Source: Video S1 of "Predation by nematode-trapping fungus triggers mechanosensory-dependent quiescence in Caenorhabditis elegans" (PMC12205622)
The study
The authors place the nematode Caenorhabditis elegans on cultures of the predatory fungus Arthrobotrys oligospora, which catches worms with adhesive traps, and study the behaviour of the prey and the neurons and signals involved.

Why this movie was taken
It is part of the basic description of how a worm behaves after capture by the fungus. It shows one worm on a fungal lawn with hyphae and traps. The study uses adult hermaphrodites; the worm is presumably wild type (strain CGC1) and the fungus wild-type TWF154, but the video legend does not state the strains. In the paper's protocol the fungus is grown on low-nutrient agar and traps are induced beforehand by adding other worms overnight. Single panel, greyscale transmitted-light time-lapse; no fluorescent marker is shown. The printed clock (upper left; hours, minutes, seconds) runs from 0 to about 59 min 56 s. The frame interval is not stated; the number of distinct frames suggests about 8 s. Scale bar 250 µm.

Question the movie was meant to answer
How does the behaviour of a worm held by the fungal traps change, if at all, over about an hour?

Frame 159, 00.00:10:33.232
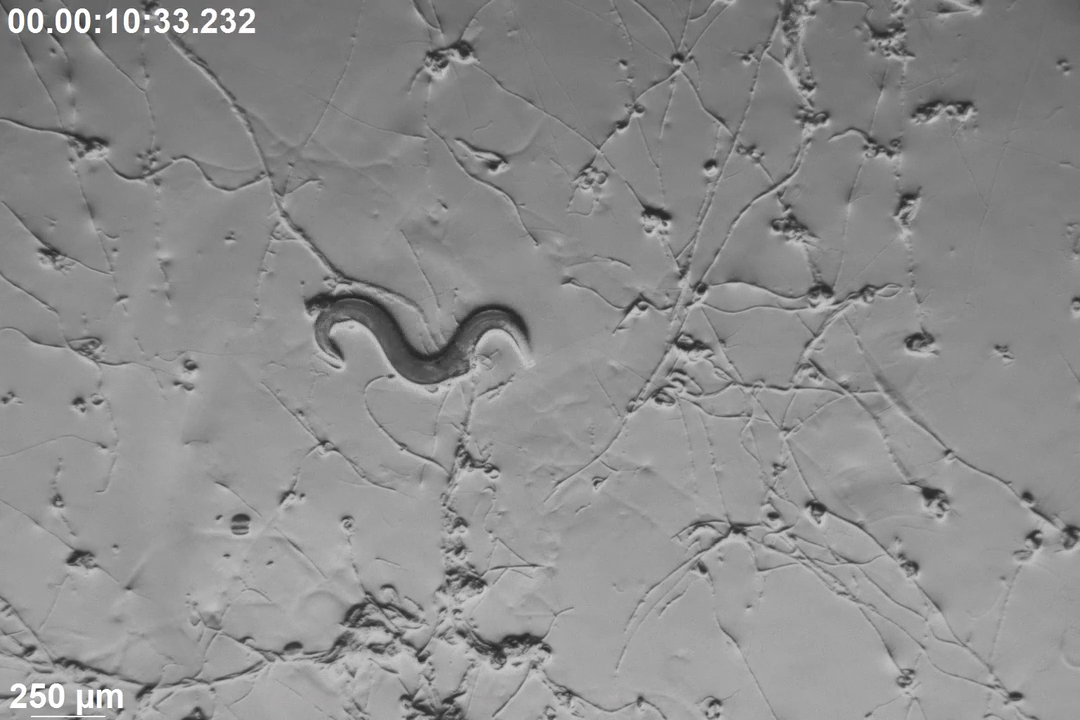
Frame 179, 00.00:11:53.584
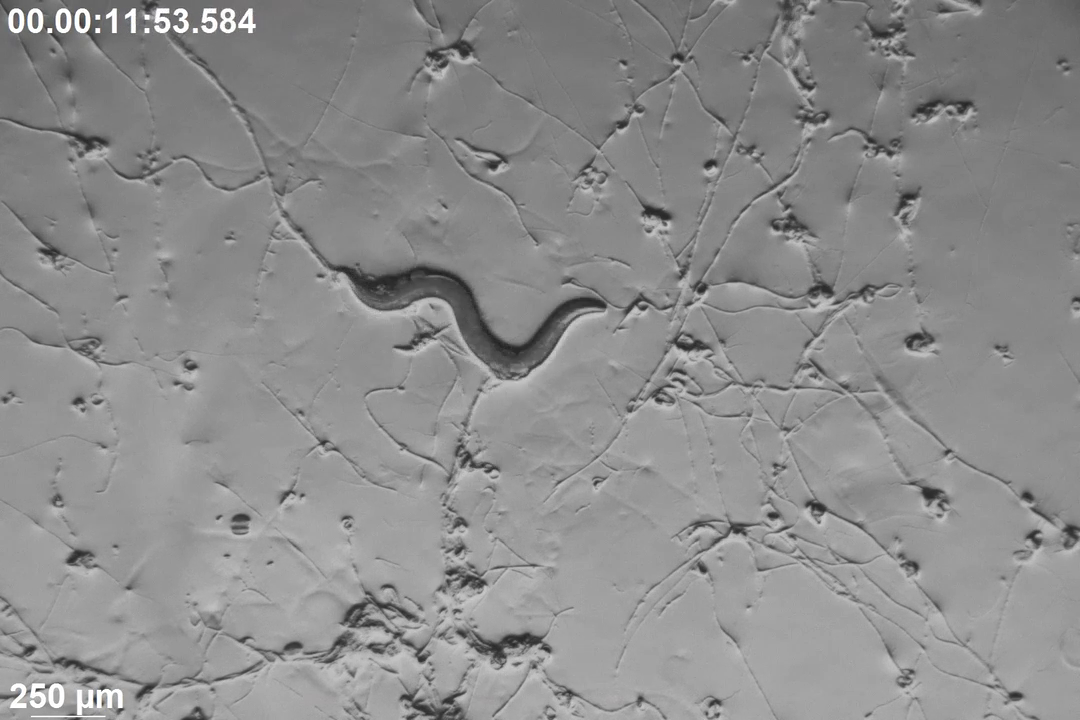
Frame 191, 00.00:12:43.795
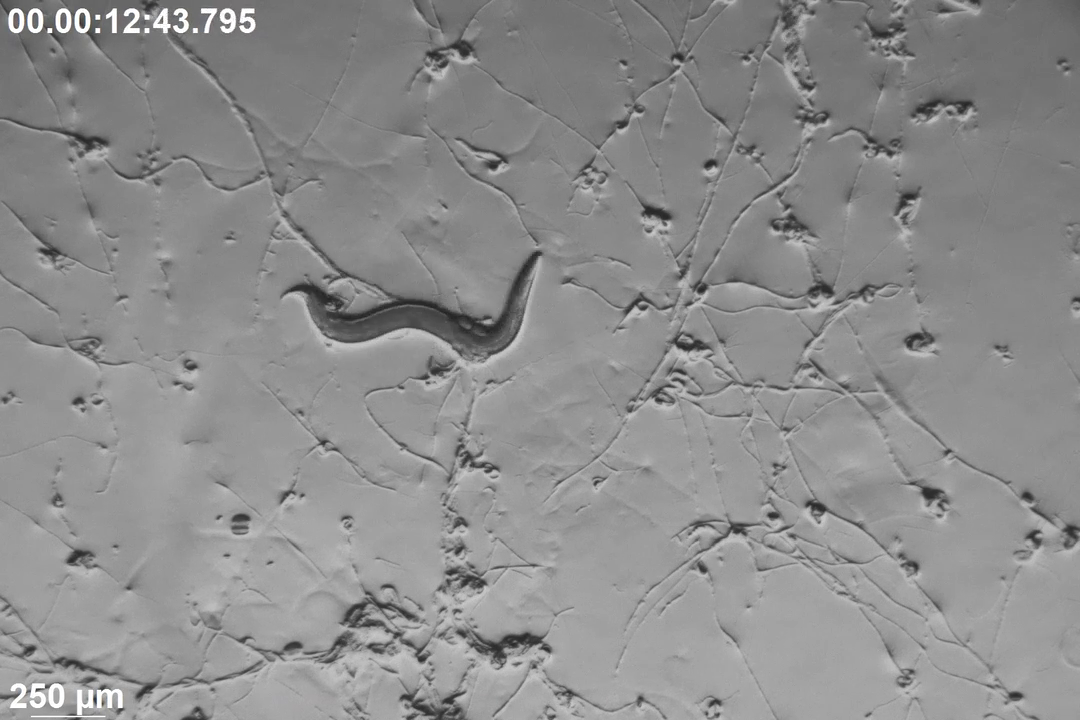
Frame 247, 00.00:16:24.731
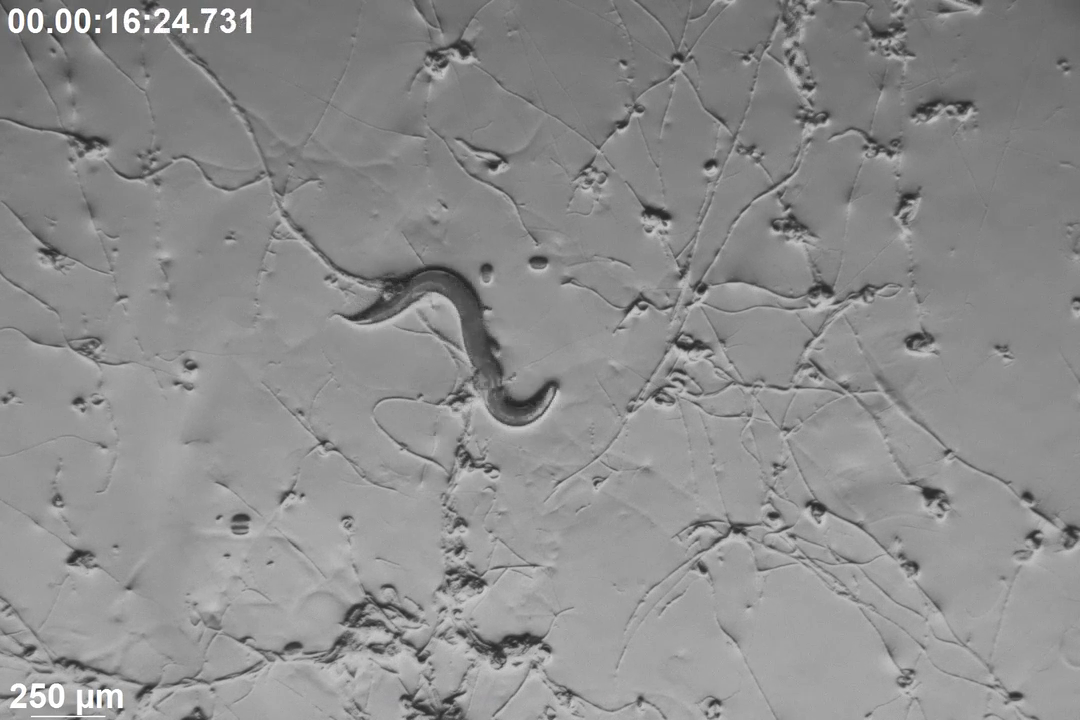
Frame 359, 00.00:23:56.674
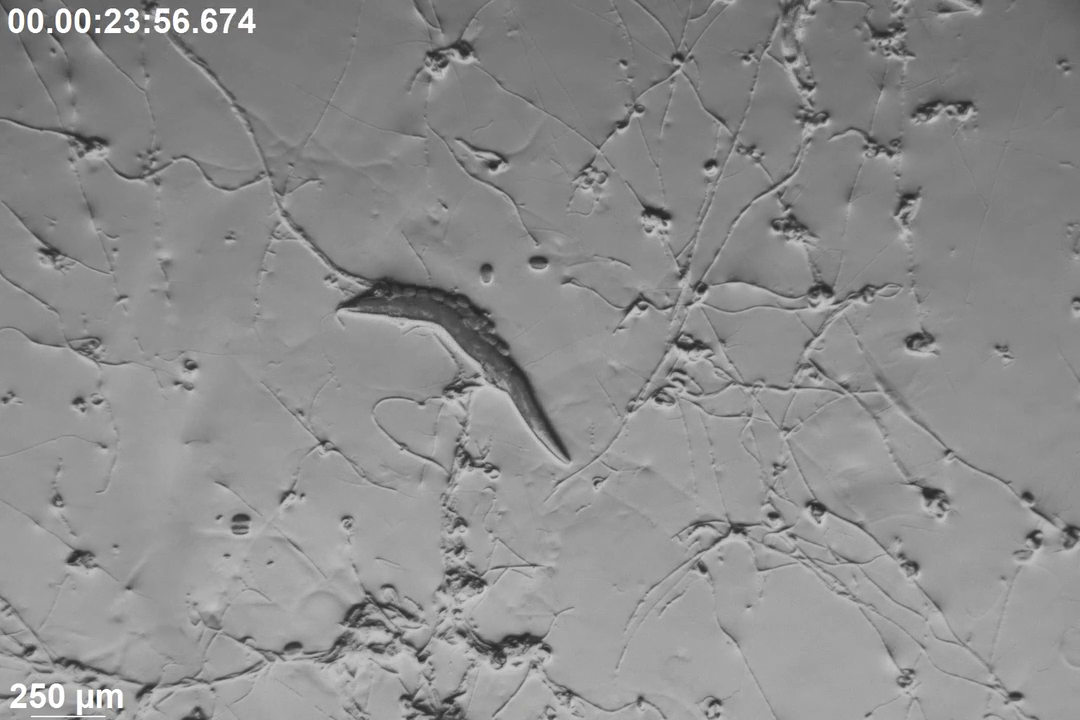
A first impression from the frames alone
The captured worm lays a burst of eggs while struggling, and laying stops as it goes quiet. Seen: two egg-sized ovals appear at 11 min 33 s and lie on the agar by about 13 min. A row then grows on the flank from about four at 17 min 35 s to about eleven by 21 min, with no clear addition later. Established: laying normally comes in short bouts of a few eggs, is favoured on food and is tied to HSN activity and body bends. Poor agar and noxious restraint should not obviously promote it. Inference: capture may trigger the vulval circuit as a last reproductive effort. Struggling may also squeeze eggs out by internal pressure, since the anterior hold lies almost opposite the emergence site. The stop may reflect sleep-related inhibition or an emptied uterus.

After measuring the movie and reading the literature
A trapped worm lays eggs, then goes still
In one filmed worm stuck in a fungus's sticky traps, about a dozen eggs came out during the struggle and none clearly after it went still; the paper itself already reports the egg-laying, citing this movie.

One worm stuck to fungal traps lays about 12 to 14 eggs while it struggles. That is real, and the paper already says trapped worms do this. The cause cannot be tested here: there is one worm, no free or glued control for eggs, and no view of what is left in the uterus.

No egg is visible in 32 sampled frames of the first 11 min 23 s, though one hidden under the body could be missed. At 11 min 33 s two ovals lie side by side on the mid-body flank. They come to lie free on the agar, shift a little until about 14 min, then stay there. After a gap of about four and a half minutes a second run starts at about 16 min. By eye there are three at 17 min, about seven at 18 min and ten or eleven by 20 min. After that the cluster keeps its layout for 40 min with no clear addition. The first reader's counts and times hold.

Movement starts to fall at about 17 min and is near its quiet level by 20.5 min, while empty agar shows no matching fall. Laying and movement end at about the same time. Against a tight link, eggs kept coming at a similar pace while movement fell by more than half.

The paper writes of "robust egg-laying (Video S1), a behavior known to be mechanically induced". None of its four main figures or two supplementary figures plots eggs.

Published work makes a mechanical contribution plausible. Stretch from retained eggs promotes vulval activity, internal pressure drives laying, and coverslip pressure expels eggs. The spacing in the second run, about 20 to 25 s, is that of a normal bout, favouring the worm's own circuit over squeezing. The hold also constricts the body at times when no eggs appear, which speaks against squeezing alone. A normal bout that happened to fall in the struggle remains a serious rival.

Two findings sit awkwardly with capture promoting laying: an intense touch reduces laying through ALA, and stress-induced sleep reduces it too. The second would fit the stop, but an emptied uterus or ordinary feedback would look the same. Nothing supports a last reproductive effort.

What is left as new is a count and a time course in one worm. I score it low.

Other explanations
1. Coincidence, a normal active phase in a gravid worm (about 30%). For: active phases start about every 20 min, last about 2 min, about 20 s between eggs. Against: 10-11 eggs over 4 min is long for one bout; starvation favours retention.
2. Passive squeezing alone (about 12%). For: emergence about 130 um from a hold that constricts the body; coverslip pressure expels eggs. Against: the body is already visibly constricted at frames 119, 125, 147 and 213-215, when no eggs appear on the flank, and eggs come at regular spacing while bending is falling.
3. Last reproductive effort (under 5%). For: timing only. Against: nothing here distinguishes it; noxious and stress inputs reduce laying.
4. Not eggs (under 1%). Against: size, shape, serial appearance at one site, two left free on the agar.
Remainder: unlisted causes, including chemical cues from the fungus.
For the stop: sleep-related inhibition, an emptied uterus and uv1 feedback after egg passage cannot be separated.

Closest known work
Nearest: PMC12205622 (source, opened): same movie, reports robust egg-laying after trapping and ascribes it to mechanical induction. Left as new: only the count and time course in one worm, and the coincidence of its end with quiescence.
PMC3878553 (opened, passages): picking-touch reduces laying by 35% over 3 h, requiring ALA. Opposite sign, brief stimulus.
PMC12308320 (opened, passages): laying reduced during stress-induced sleep after heat or UV; ALA alone not required. Same association, different stressor, hours not minutes.
PMC5142809 (opened, passages): unlaid eggs/stretch promote the active state; activity phased with body bends; uv1 feedback ends it. Free worms.
PMC12633729 (opened, passages): pressure and stretch drive laying; describes Medrano & Collins 2023 (PMC10280788, tried, not open).
PMC12714348 (opened, passages): coverslip pressure causes egg expulsion.
PMC2887794 (opened, passages): bursts about 20 min apart, about 20 s between eggs.
PMC10335835 (abstract only): a biting predator shifts where eggs are laid.

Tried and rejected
Automatic counting on the flank was not attempted: eggs merge with the worm's shadow, so counts are by eye. Free-egg thresholding worked only at frames 205 and 231; an earlier threshold merged eggs with the worm. Segmented width (71-85 um) includes attached eggs and shadow, so it cannot show whether the uterus emptied. Drift or focus as cause rejected: empty-agar difference stays low. Corrections to my first draft: the free eggs move slightly until about frame 209, and the constriction at the anterior hold is present from at least frame 119, not first at 271. The second counts against squeezing alone. Two searches for egg-laying in fungus-trapped nematodes gave nothing beyond the source.

